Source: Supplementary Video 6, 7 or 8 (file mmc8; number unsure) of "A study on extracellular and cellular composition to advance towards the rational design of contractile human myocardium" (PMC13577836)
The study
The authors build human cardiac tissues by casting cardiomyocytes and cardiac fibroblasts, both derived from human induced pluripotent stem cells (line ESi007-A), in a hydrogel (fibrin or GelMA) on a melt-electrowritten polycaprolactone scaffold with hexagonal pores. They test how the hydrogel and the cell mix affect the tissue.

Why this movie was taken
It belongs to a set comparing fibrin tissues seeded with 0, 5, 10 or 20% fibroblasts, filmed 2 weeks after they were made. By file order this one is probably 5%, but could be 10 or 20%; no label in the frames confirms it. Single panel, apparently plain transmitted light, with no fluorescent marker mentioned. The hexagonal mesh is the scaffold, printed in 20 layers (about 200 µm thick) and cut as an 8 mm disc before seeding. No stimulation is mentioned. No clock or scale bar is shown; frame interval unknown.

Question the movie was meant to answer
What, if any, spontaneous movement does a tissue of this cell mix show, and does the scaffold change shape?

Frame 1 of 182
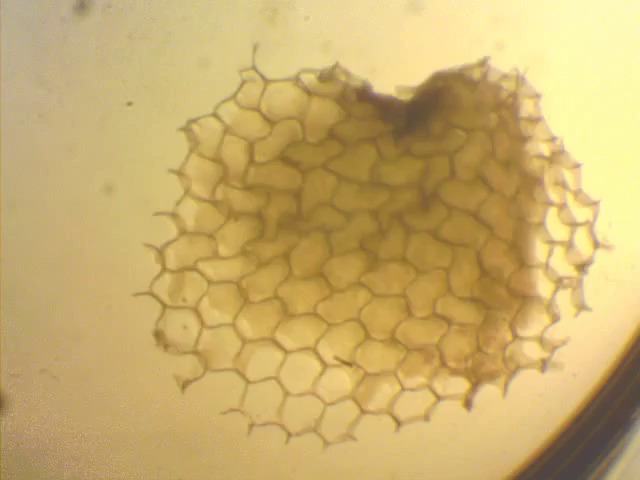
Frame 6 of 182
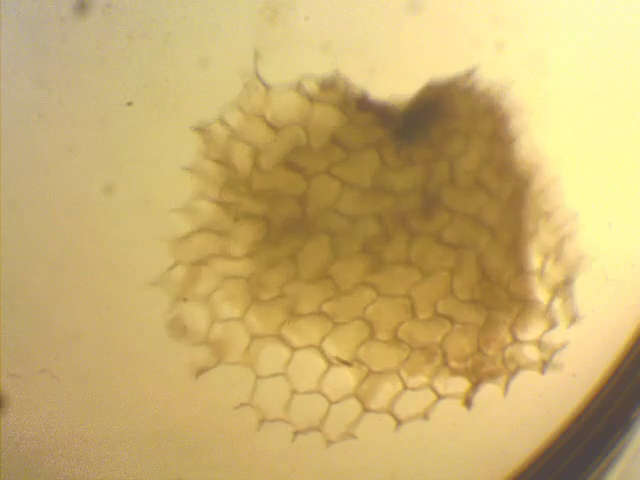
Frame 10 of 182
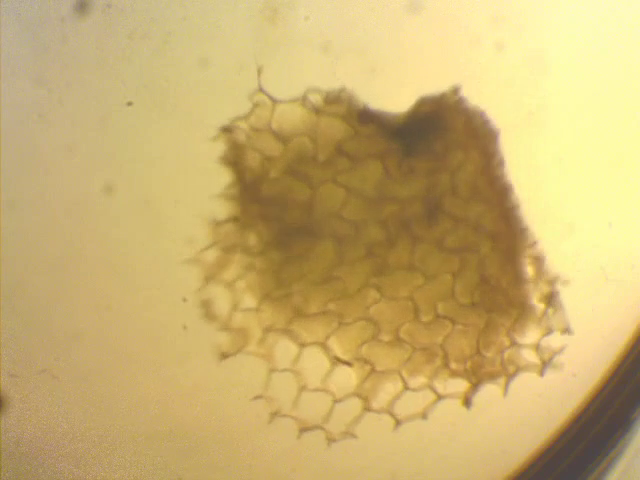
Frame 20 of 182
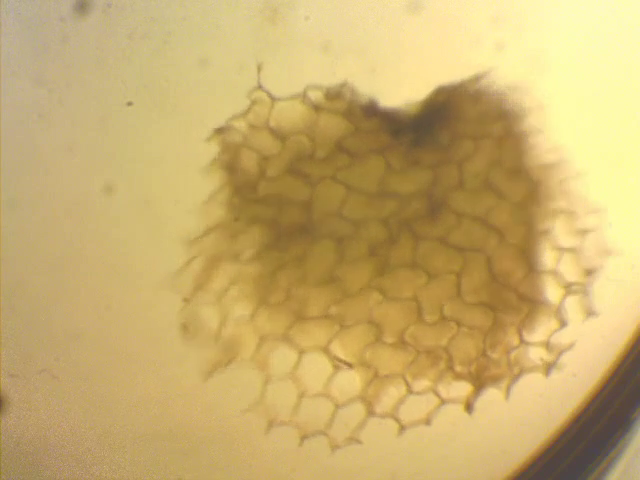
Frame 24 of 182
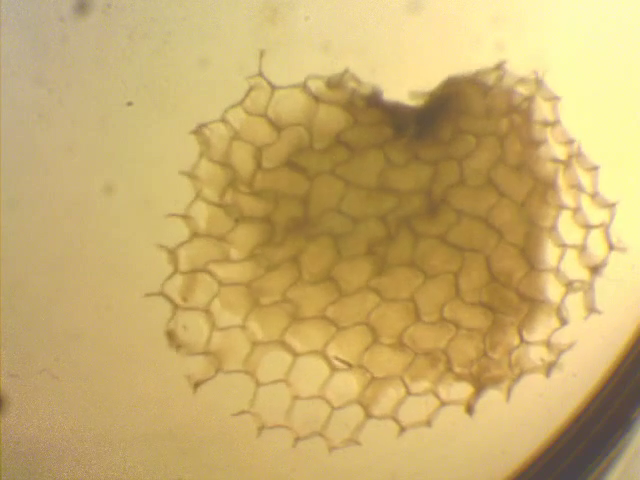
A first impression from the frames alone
Beating turns the disc step by step about its lower margin, like a ratchet. Seen: the lone strut shifts toward the sharp-bordered side by roughly a tenth of the disc's width over six beats. The steps fall at beats (compare rests 42, 63-73, 104-114, 135, 150-161, 182). The thinner flank's tip also rises slightly while the lower margin hardly moves, so this looks like rotation by several degrees rather than simple sliding. Within beats 4 and 6 the strut appears to advance during shortening and again during recoil (116, 120, 126, 128; 161, 166, 172, 176), with no clear reversal. Known: a cyclic shape change moves a body only if forward and return strokes differ, for example in friction or path. Inference: asymmetric muscle, rolled flanks and a restrained margin give a crawling stroke. Net rotation per beat could then report mechanical asymmetry, and would bias any analysis using a fixed reference frame.

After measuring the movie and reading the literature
Free beating heart-tissue discs turn step by step
In 4 of the 5 loose, beating heart-tissue discs measured, the disc turned step by step with its beats (0.6 to 2.5 degrees per interval) and did not turn back in the rests; the fifth hardly turned, and the cause of the turning is untested.

What cannot be tested comes first: no movie blocks beating, frees the margin, levels the floor or shows flow, and no non-beating disc was opened. The stepping is seen; its cause is not.

A disc of human heart tissue on a hexagonal plastic mesh lies loose in a well and beats. Matching about 200 mesh junctions between rests, I find that it turns 0.7, 1.7, 1.1, 1.7, 1.3 and 1.5 degrees over six beats, the same way in 6 of 6, 8.0 in all. Turning the first frame by 8 degrees reproduces the last at r=0.89, against 0.13 unturned. The projecting strut moves 49 pixels in steps, while the well wall stays within 0.2. Contracted frames advance as well. Late relaxation adds 0.14-0.20 degrees per rest in the same sense, then stops.

Three details of the first reading need correction. Several specks offered as a dish reference sit at the same pixels in other movies and are probably dirt in the optics. The lower margin is not a hinge: the net pivot lies near it, but single-interval pivots scatter, the margin moves 8-12 pixels per beat and the disc also shifts about 23 pixels. And the strut's advance in both strokes holds in beats 4 and 6 but not in beat 1; its neighbourhood bends 8-10 degrees, so this is not evidence of rotation in both strokes.

Three of four other whole-disc movies step too, by +8.8, -6.1 and +4.4 degrees; with the main one, 23 of 23 intervals keep their movie's sense. One of these turns the other way and mostly slides. The fourth, mmc3, beats and slides but nets only 0.4 degrees with mixed signs. Turn does not follow beat size: mmc10 and mmc3 overlap in amplitude but differ in turn. With one disc per cell mix, nothing can be said about fibroblasts.

The best explanation is self-propulsion by an uneven deformable body whose two strokes differ. A constant weak bias released only when beating breaks friction, or settling after handling, remains possible; in mmc9 the first step is the largest.

The passages read mention visible motion and scaffold deformation but no net displacement; the Fig. 4A image could not be viewed. The nearest paper opened, PMC6895104, treats the moving-reference problem; designed heart-cell swimmers are cited in PMC10784361. What is left as new is small: unanchored patches that were not built to move can turn beat by beat, so motion analysis should be registered per beat.

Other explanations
1. Camera or dish motion: rejected in the main movie (wall within 0.2 px) and mmc10 (wall within 1 px). Not checked against a wall in mmc7, mmc9 or mmc3, where only the still rests speak against it.
2. Continuous medium swirl, convection or tilt: would turn the disc in rests; rejected as sole cause. A constant weak bias that acts only when beating breaks static friction (stick-slip down a slope) is NOT excluded, ~20%; mmc9's slide would fit it too.
3. Settling after handling: steps should decay; they do not over 6 beats, or over 10 intervals in mmc7. mmc9's first step is its largest (-2.50, then -0.76, -1.98, -0.87), which is weakly for it. ~10%.
4. Incomplete relaxation read as rotation: explains at most the 0.14-0.20 deg tail per rest; peak frames advance too and late rests are flat.
5. Friction crawling versus fluid paddling: cannot be separated.
6. Lower margin caught on floor or wall: possible here, not needed, as stepping recurs with other pivots.

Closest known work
Nearest opened: PMC6895104 (opened by passages), adaptive-reference image correlation for beating cardiomyocyte tissue lacking stationary reference frames. Same: a fixed reference misleads motion analysis. Differs: no whole patch turning per beat found in the passages.
PMC10784361 (opened by passages): CNT-cardiomyocyte biohybrids; cites cardiomyocyte-driven swimmers (Shin 2018; Lee 2022), which I did not read. Same: beating heart cells propel an object. Differs: designed swimmers.
PMC5701057 (abstract only): magnetic hydrogel crawler progressing by cyclic deformation on asymmetric surfaces; no muscle.
PMC12446554 (opened by passages): melt-electrowritten cardiac patches; no locomotion in the passages.
PMC3499757: recalled from memory, not in the open collection; only a lead.
Left as new: only the measured beat-by-beat turn of undesigned, unanchored patches in 4 of 5 discs. Searches for it found none, but were limited.

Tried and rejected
Lower-left strut tracking lost its target near frame 120 (score down to 0.29) and the 'rod' is optics dirt; neither is used. mmc7 scale changes (0.983-1.016) show some rest frames were not fully relaxed, so its single steps are approximate. mmc3 frames were spaced arbitrarily, not at verified rests, and it probably has the earlier 35-layer scaffold (inferred from file order and), so it is not a clean weak-beat control. A link between beat size and turn was looked for and is not supported. A common handedness and a common lower-margin pivot were rejected. Phase assignment was not possible because the mesh bends. SIFT was unavailable.

